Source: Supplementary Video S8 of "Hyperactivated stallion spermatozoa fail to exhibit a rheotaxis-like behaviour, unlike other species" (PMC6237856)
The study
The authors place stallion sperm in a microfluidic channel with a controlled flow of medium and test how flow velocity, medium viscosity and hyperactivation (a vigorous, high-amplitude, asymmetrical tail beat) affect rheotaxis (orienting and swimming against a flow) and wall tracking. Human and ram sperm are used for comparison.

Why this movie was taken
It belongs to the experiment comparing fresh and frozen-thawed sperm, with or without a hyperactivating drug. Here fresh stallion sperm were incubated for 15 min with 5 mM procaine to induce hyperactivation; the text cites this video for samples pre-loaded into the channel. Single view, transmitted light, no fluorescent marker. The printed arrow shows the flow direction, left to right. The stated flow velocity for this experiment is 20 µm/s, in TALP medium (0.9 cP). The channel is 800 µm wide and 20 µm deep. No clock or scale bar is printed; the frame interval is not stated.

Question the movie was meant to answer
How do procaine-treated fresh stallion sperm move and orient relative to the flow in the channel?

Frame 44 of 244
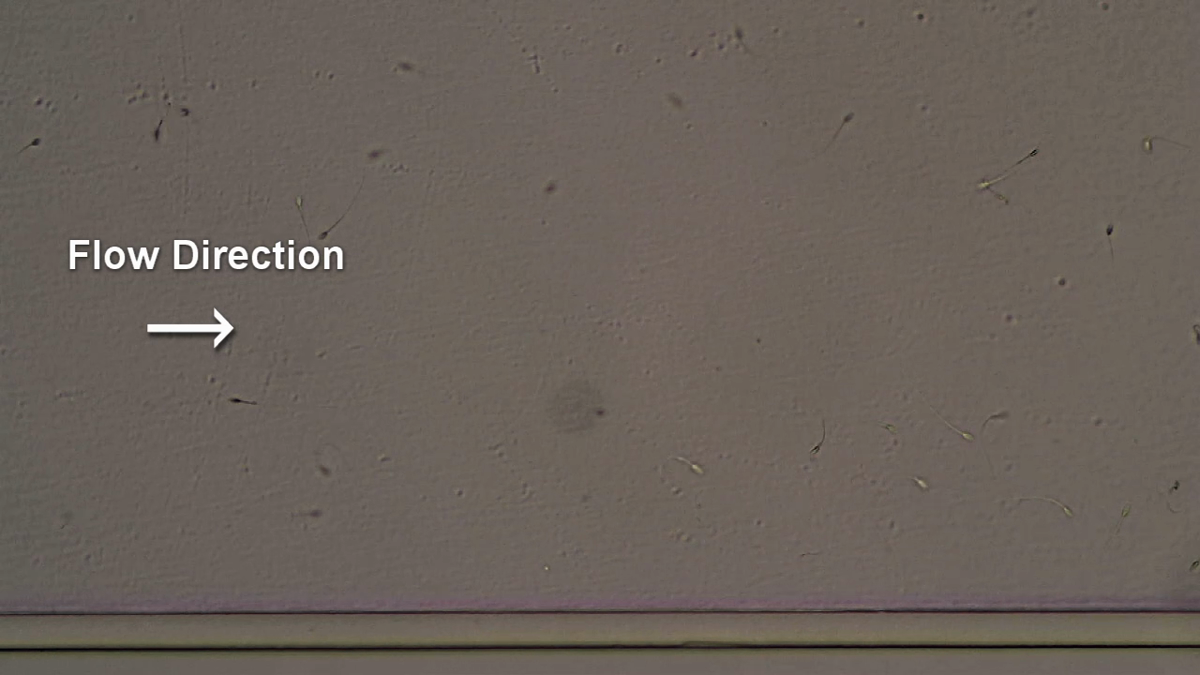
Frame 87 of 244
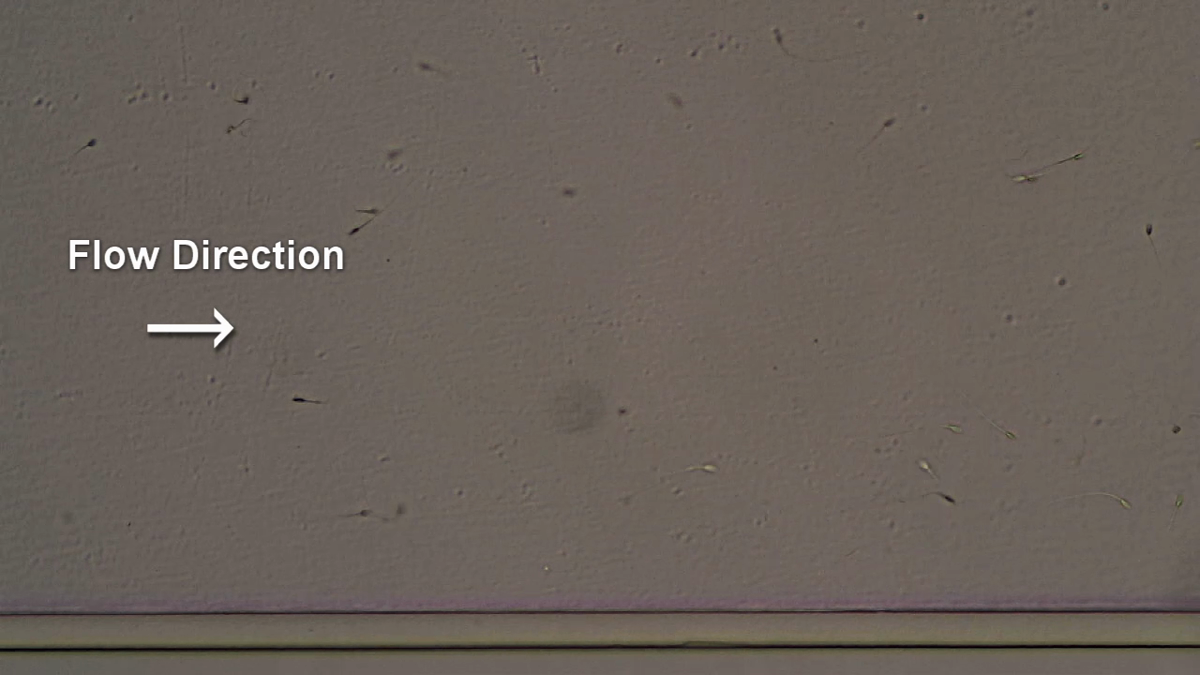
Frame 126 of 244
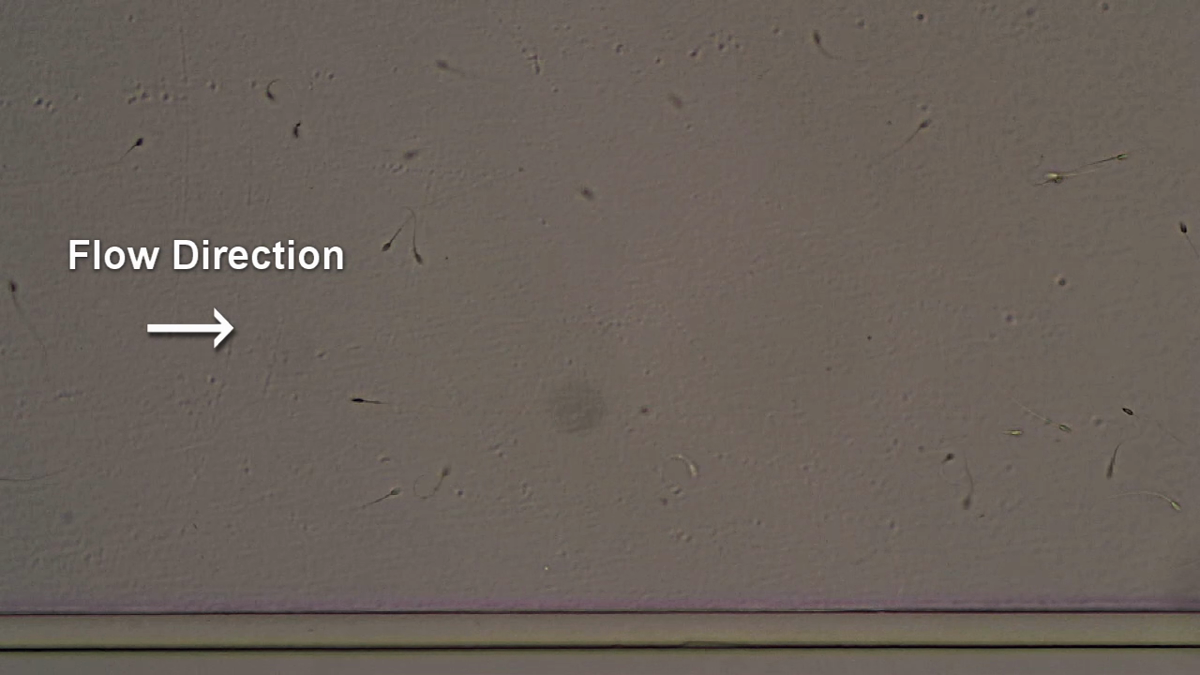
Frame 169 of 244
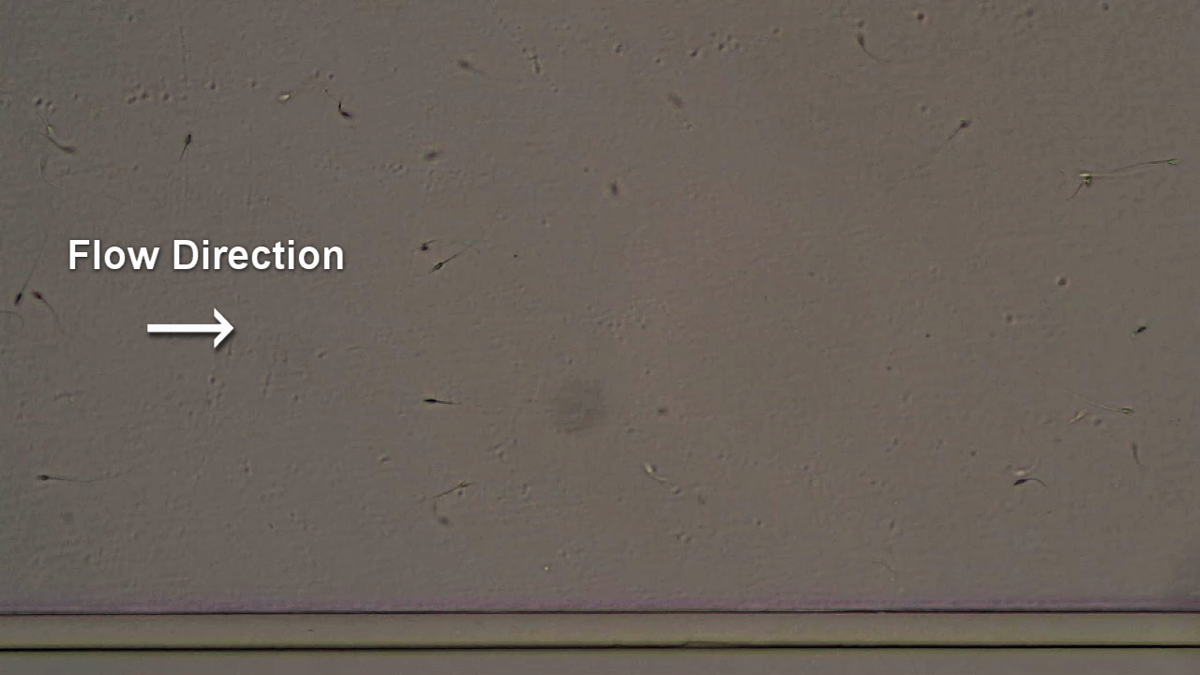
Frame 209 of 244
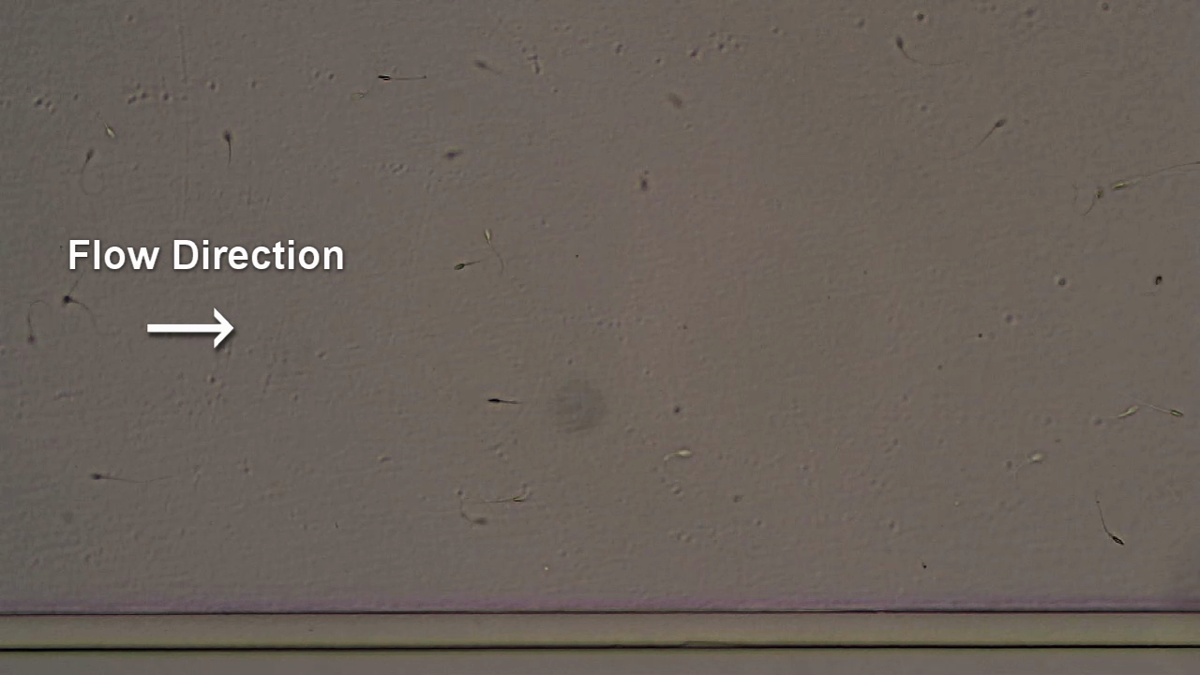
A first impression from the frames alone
An apparently non-beating sperm slowly turns from downstream-facing to crosswise and slightly past it. Seen: the cell enters with its tail behind it on the upstream side. It keeps that oblique pose with little change to about frame 139, swings through crosswise by about frames 181-202, and by 230-244 its tail leans slightly downstream. It shows no obvious beat and drifts with the flow. Established: shear near a surface can turn sperm upstream largely mechanically. Inference: this may be that turn caught in a cell that is not propelling itself, which would separate the orienting half of rheotaxis from the swimming half. Rotation looks quickest near crosswise, as expected for shear alignment. The background treats rheotaxis as a behaviour of swimming cells, so passive orientation could inflate heading-based counts.

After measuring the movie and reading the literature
Motionless sperm slowly turned while drifting
One horse sperm with no visible tail beat slowly swings round as it drifts in a flow, but other still sperm turn the opposite way and some turn even without flow, so this is most likely ordinary passive tumbling and not a preference for facing upstream.

The decisive tests for a passive cause are missing: killed cells, stopped flow and flow reversal cannot be run on these files. The one control available went against a purely flow-driven account. In S5, with no applied flow, 3 of 7 followed sperm turned clearly by eye and 4 of 7 held their angle. Those cells may be weakly active or pushed by swimmers, and automatic angle tracking failed there.

The observation itself holds. A straight-tailed sperm enters facing downstream and drifts with the flow. Its tail swings from 151 deg (nearly upstream) at frame 39, through crosswise at about frame 188, to 73 deg at the end. Turning peaks at about 1.1 deg per pixel of bulk drift around 107 deg and falls to 0.17. The correction matters because the flow slowed and recovered during the film. No beat is seen over runs of consecutive frames, while beating neighbours shown in the same way change shape every frame. Its angular jitter matches six other single drifters, though its lateral head jitter is slightly the highest. A weak beat cannot be excluded.

Passive rotation in the vertical shear of a 20 um deep channel remains the best reading for this cell, at about 65%. The visible tail lengthens and the head loses contrast during the turn, and the cell slows to about 0.7 of the flow marker near the fastest turning. Changing tilt, depth or wall drag would explain why constant-shear laws fit poorly. That is inference; tilt was not measured.

The wider claim, that shear alone does the orienting half of rheotaxis, is not supported. Of 7 single non-beating cells in S8, 3 turned toward tail-downstream (15, 0, 6), 2 turned away (4: 115 to 133; 7: 16 to 25) and 2 already near tail-downstream stayed (1, 27). Among clumped cells left out, 11 and 14 turned away too. The focal cell stalls just past crosswise. The count shows no upstream bias.

The source paper reports neither headings nor immotile cells; it counts cells passing 15 mm, so passive turning cannot inflate its result. Sperm tumbling in shear and lying along flow backwards or forwards is already in print (PMC6527678), as is passive rheotactic turning of beating sperm (PMC4804285). What is left is one measured single-cell example of a known kind.

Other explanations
(1) Passive preference to face upstream (weather-vane at the wall). FOR: 3 of 7 turned toward tail-downstream, 2 of 7 sit there. AGAINST: 2 of 7 turned away (4 and 7); the focal cell stalls at 73 deg; seven cells cannot show a bias. About 10% as a rule. (2) Weak or slow beat, or slow active bend. FOR: frame interval unknown, tail tip blurred, tail slightly curved late, lateral head residual slightly above the other single drifters, and curved cells turn in S5 without applied flow. AGAINST: no visible beat, angle residual within the range of the others. About 15%. (3) Brief wall drag or disturbance from neighbours. FOR: speed dip to about 0.7 at the fastest turning; swimmers pass close to turning cells in S5. AGAINST: no cell touches the focal cell in frames viewed. About 15%, and may act together with shear. (4) Flow-speed change alone: does not explain the peak, which survives division by bulk drift. (5) Tracking or compression artefact: rejected; turn is plain by eye and two measurements agree.

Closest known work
PMC6527678 (opened at passages) is nearest: spermatozoa tumble in shear and mostly lie aligned with flow, 'either backwards or forwards depending on the vertical position in the channel'. Same: flow-driven turning, both directions. Differs: pinched-flow sorter; the passages read give no angle curve for a drifting cell. PMC4804285 (opened at passages): rheotactic turning of human sperm is passive, beat and calcium unchanged; differs in that those cells beat. PMC4031982 (opened at passages): shear-alignment model for beating human and bull sperm. Left as new: only an angle-versus-drift curve for one apparently non-beating stallion sperm, with mixed turning senses among 7 cells. Searches in checks found no open paper on that; classic work outside the open set was not checked.

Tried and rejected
First angle census returned no output and was rerun. Constant-shear cot law and ln tan law fit poorly. Automatic angles in S5 failed (residual 5-12 deg in 7 of 8 seeds; the head tracker wandered), so S5 was read by eye; an eighth S5 seed was left out because its identity between frames 1 and 30 is unclear. No matched numerical beat control on a single beating cell: the control is visual only. Tracks 3, 5, 9, 20, 21, 25, 29, 31 not used for angles: residual 11-32 deg. Tracks 2, 11, 14, 28 left out as clumped or with cells crossing, though 11 turned 100 to 174 deg and 14 turned 146 to 172 deg, both away from tail-downstream, and 28 turned 1 to 42 deg. S6 and S7 tracked for position only.

